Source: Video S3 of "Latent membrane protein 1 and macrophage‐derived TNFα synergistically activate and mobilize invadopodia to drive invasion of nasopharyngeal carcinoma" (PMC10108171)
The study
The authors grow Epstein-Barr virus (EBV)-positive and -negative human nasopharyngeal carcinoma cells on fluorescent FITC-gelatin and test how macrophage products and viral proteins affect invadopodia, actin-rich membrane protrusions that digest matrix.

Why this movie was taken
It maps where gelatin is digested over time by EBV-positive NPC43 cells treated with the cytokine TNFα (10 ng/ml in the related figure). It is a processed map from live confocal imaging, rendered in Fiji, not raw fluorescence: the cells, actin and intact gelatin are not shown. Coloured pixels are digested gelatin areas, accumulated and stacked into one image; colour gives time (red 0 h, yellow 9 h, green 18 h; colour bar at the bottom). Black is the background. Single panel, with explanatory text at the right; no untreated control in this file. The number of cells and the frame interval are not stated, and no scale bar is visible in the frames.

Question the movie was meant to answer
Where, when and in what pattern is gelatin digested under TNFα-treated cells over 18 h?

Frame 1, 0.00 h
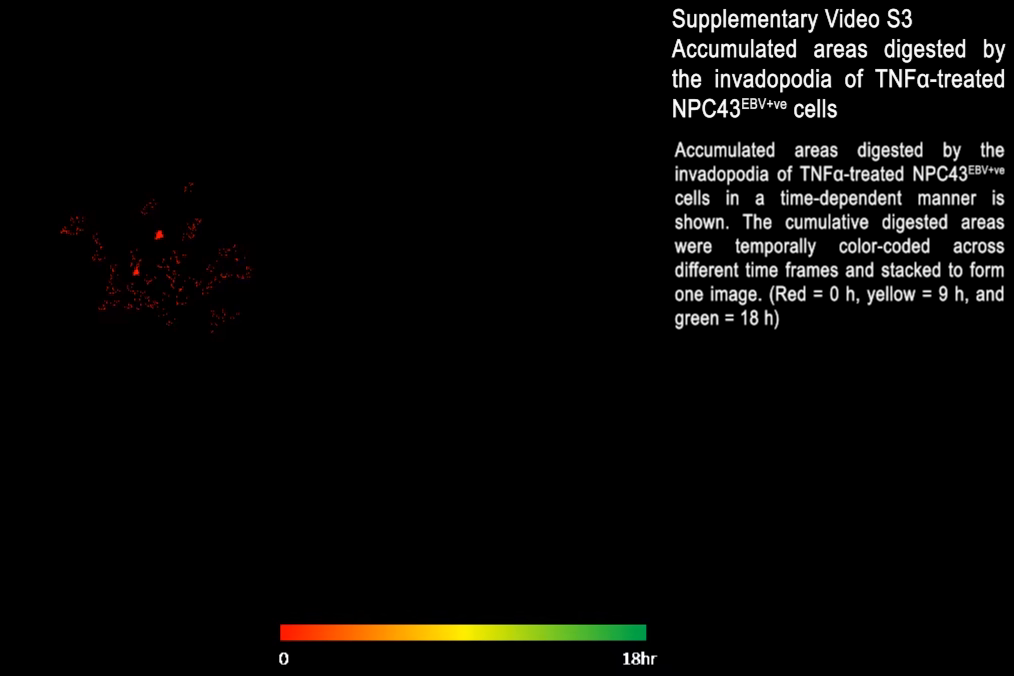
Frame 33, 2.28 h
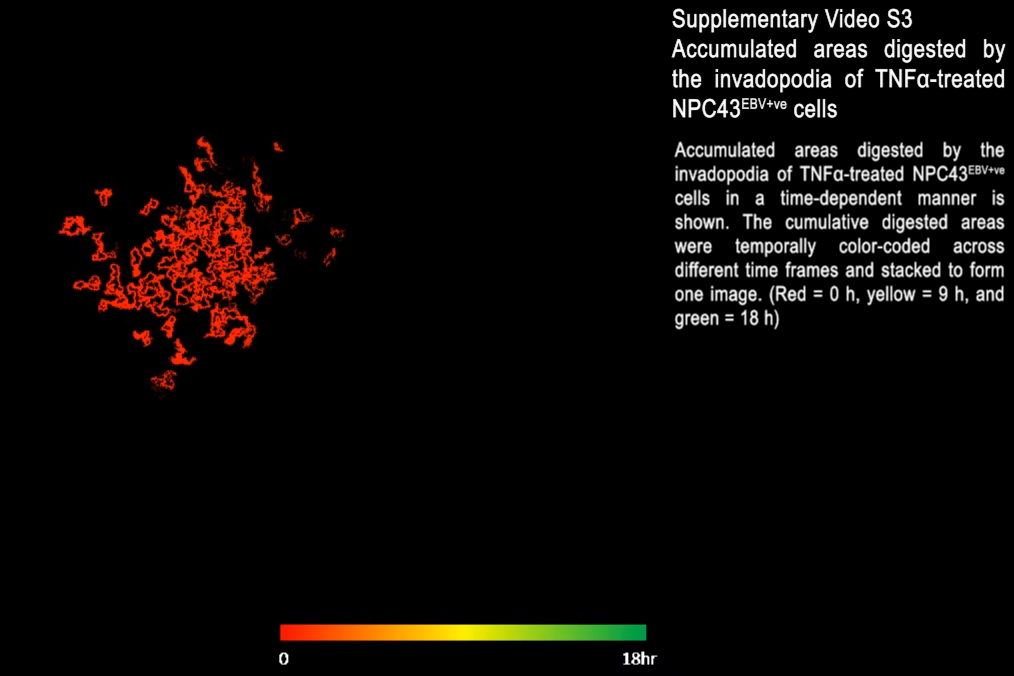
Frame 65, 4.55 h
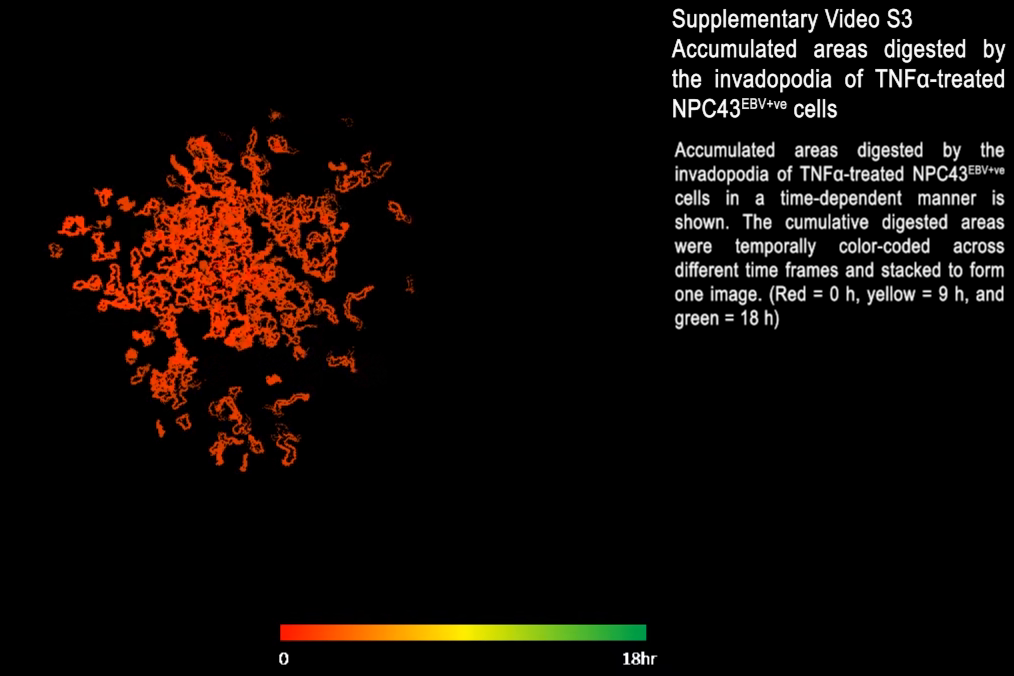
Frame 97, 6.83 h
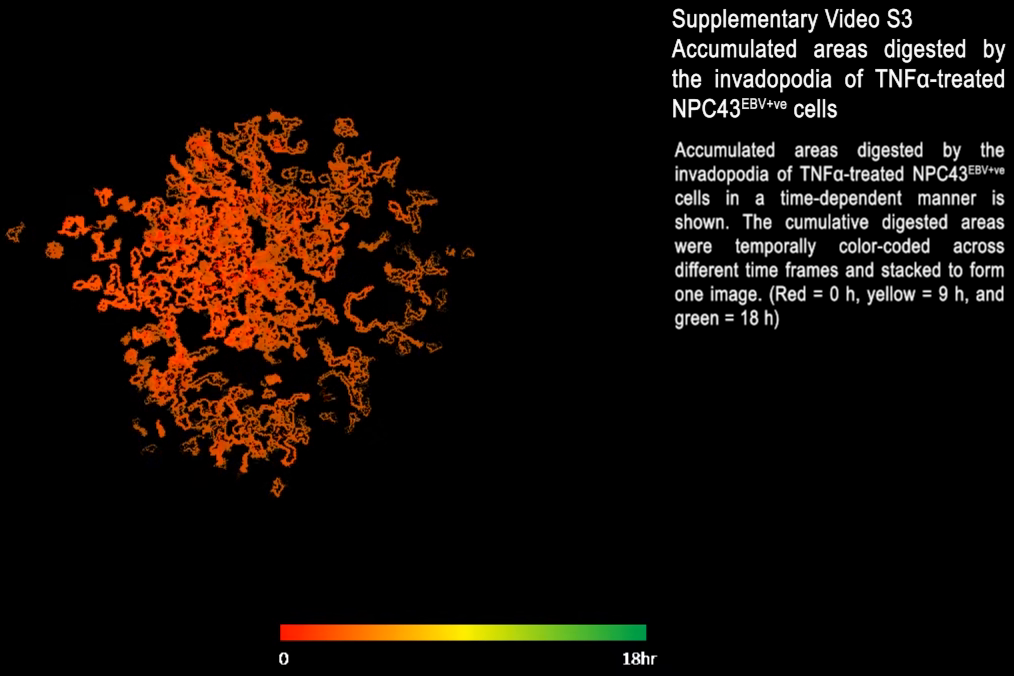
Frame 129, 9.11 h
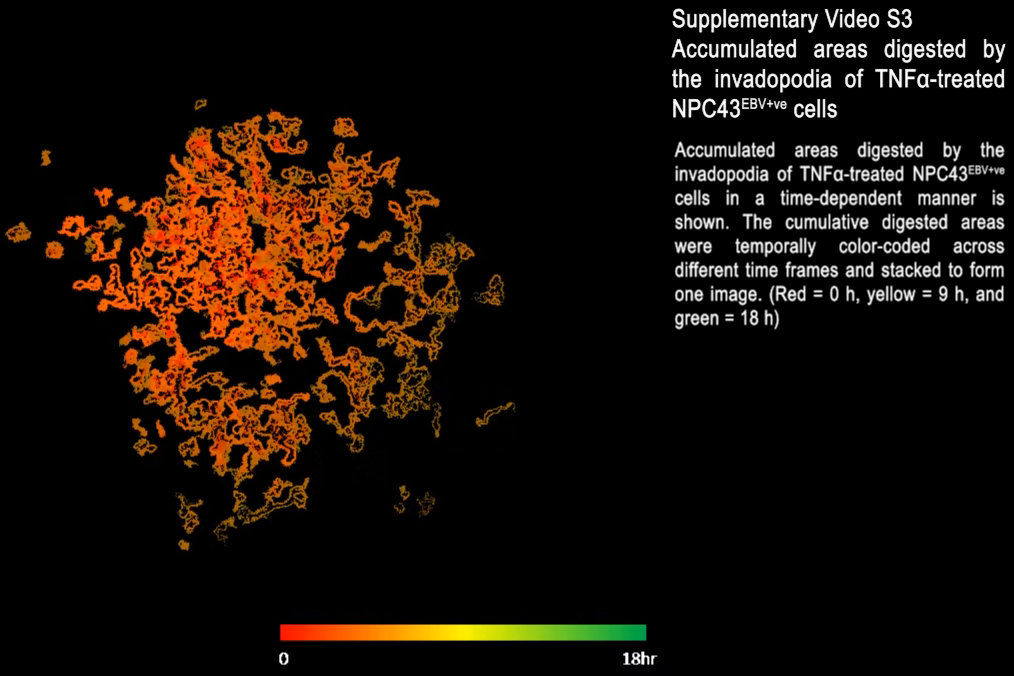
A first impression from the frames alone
One travelling invadopodium appears to make a U-turn. From about 3.1 h a short strip lengthens first toward the old cell centre. It bends from about 4.1 to 4.6 h and by 6 to 7 h runs back outward, forming an open C around gelatin that stays undigested. Notes from the close-up recording (Video S4) place a single actin dot at the growing tip. The cell was extending rightward and downward over these hours, so the turn may mark a change from rearward actin flow to forward drag by the moving cell body, or steering away from cut matrix. Invadopodia are usually described as fairly stationary, so a long single track with a reversal is worth study. The reversal is seen; the forces are inferred.

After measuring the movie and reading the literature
One wandering invadopodium cuts a C-shaped track
One matrix-digesting actin dot (1 event, 1 cell) travelled inward, bent and travelled outward again over about 3.5 hours; the bend is real, but its cause is untested, chance wandering cannot be ruled out, and most neighbouring dots moved the other way during the return, which speaks against a simple drag by the cell body.

What cannot be decided comes first: nothing in these files tests what turned this dot. There is one event in one cell, and no actin-flow, nuclear-label or inhibitor data for it.

The event itself is real. A TNFα-treated cancer cell leaves a C-shaped cut in the gelatin. In the colour-coded map the C fills from its upper-right end, frames 43-90, apart from a faint first stretch where the threshold order is unclear. Raw gelatin in Video S4 agrees, and one LifeAct dot sits at the growing tip in 43 unique frames. It goes 115 px left, then 316 px right. Two dots cutting separate arms, or filling from both ends, are excluded. "U-turn" is generous: first and last thirds differ by 112-121 degrees and the track is not retraced.

The first reader proposed rearward actin flow followed by drag from the advancing cell. That needs neighbours to share the motion. Mostly they do not: 6 of 8 other tracks in the same field have net leftward motion during the return, one by 172 px. Over the longer window 6 of 11 flank dots go right, with mean near zero. Some evidence goes the other way: for one hour 4 of 6 flank dots drift right, at a quarter of the C dot's speed, and three near dots move together to the right and up. The dot also speeds up across the bend and is slower afterwards (16.6, 24.0, 12.9 px per frame). Drag alone is therefore unlikely, not disproved. Steering away from cut matrix is weak: intact gelatin lies between the bend and the old network.

Wandering is the simplest account that survives. Giving the dot's own turning angles random signs yields as large a turn in 37% of simulated paths. That fails to reject chance; it does not prove it. Sharp turns appear in 18 of 63 S2 tracks and 10 of 43 S5 tracks, uncurated. The inward leg may be a common edge-to-centre bias.

One idea stays open. Dots are scarce in the dark central disc, probably the nucleus (5 against 92 counts), and the bend lies to its right. But the gap is 0.3-0.4 radius and the fit is unstable. A nuclear label and many hand-checked tracks would test it.

The source paper shows this track in Figure 2C and Video S4, calls it worm-like and offers lateral actin nucleation as the cause. I found no discussion of the bend in passages read. Motile invadosomes were already known in Src-transformed fibroblasts. What remains new is a measurement of one dot: little surprise, and no supported mechanism.

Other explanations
(1) Shared rearward flow, then forward drag by the cell body: about 12%. Needed test, do neighbours move with the dot: came out mainly against. In the S4 field 6 of 8 other tracks overlapping the return leg have net leftward motion while the C dot goes right, one by 172 px (x 429 to 257, i=24-41; a check, checked by eye). In S2 frames 50-70, 6 of 11 flank dots go right, mean -0.04 +/- 0.19 px per frame against 0.83 for the C dot. For it: in S2 frames 50-62, 4 of 6 flank dots go right (0.22 +/- 0.10); three near dots at frames 46-58 are aligned (polarity 0.86) and move right and up; the cell's right side advances by eye. Nucleus and cell-edge velocities could not be measured reliably. (2) Deflection at the nuclear or central-body boundary: about 15%. For: 5 dots in the central disc against 92 in the ring (density ratio 0.12; repeated counts over 12 time points, not 97 separate dots). Against: at the bend the dot is 1.27-1.44 fitted radii out, the fit is unstable (0.63-0.68 at i=18-22 would put the dot inside), 1 event, no nuclear label in this movie. (3) Avoidance of cut gelatin: about 8%. For: the old network lies to the left. Against: intact gelatin separates it from the bend, and tracks touch or cross elsewhere; not tested statistically. (4) Two dots or rendering artefact: about 2%, excluded by raw gelatin and the LifeAct kymograph. The rest is unassigned.

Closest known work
PMC10108171 (opened, text and Figure 2): same movie and track; motile invadopodia are its stated result. Left as new: only the measured ordering, bend angle, speed and neighbour comparison for one dot. PMC5773524 (passages opened): invadosome motility in NIH-Src cells, reduced by liprin-alpha1 depletion; other cell type, no bend analysis in passages read. PMC4103095 (passages opened): automatic invadopodia tracking; no reversal in passages read. PMC4377574 (abstract, and a keyword search that returned only methods and references): invadopodia touch and indent the nucleus; it bears on rival 2, and places invadopodia under the nucleus, which does not favour exclusion from it.

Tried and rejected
Free peak linking in S4 lost the dot; replaced by a path kymograph and a second tracker that follows it for i=0-39. S2 linking found the C dot only in frames 30-40. Cell centroid and edge from thresholding merged neighbouring cells and are not used as evidence. Actin dimming as a marker of turning: no correlation (rho -0.004). An earlier draft said speed was unchanged at the bend; a check shows it is not, so that argument against drag is withdrawn.

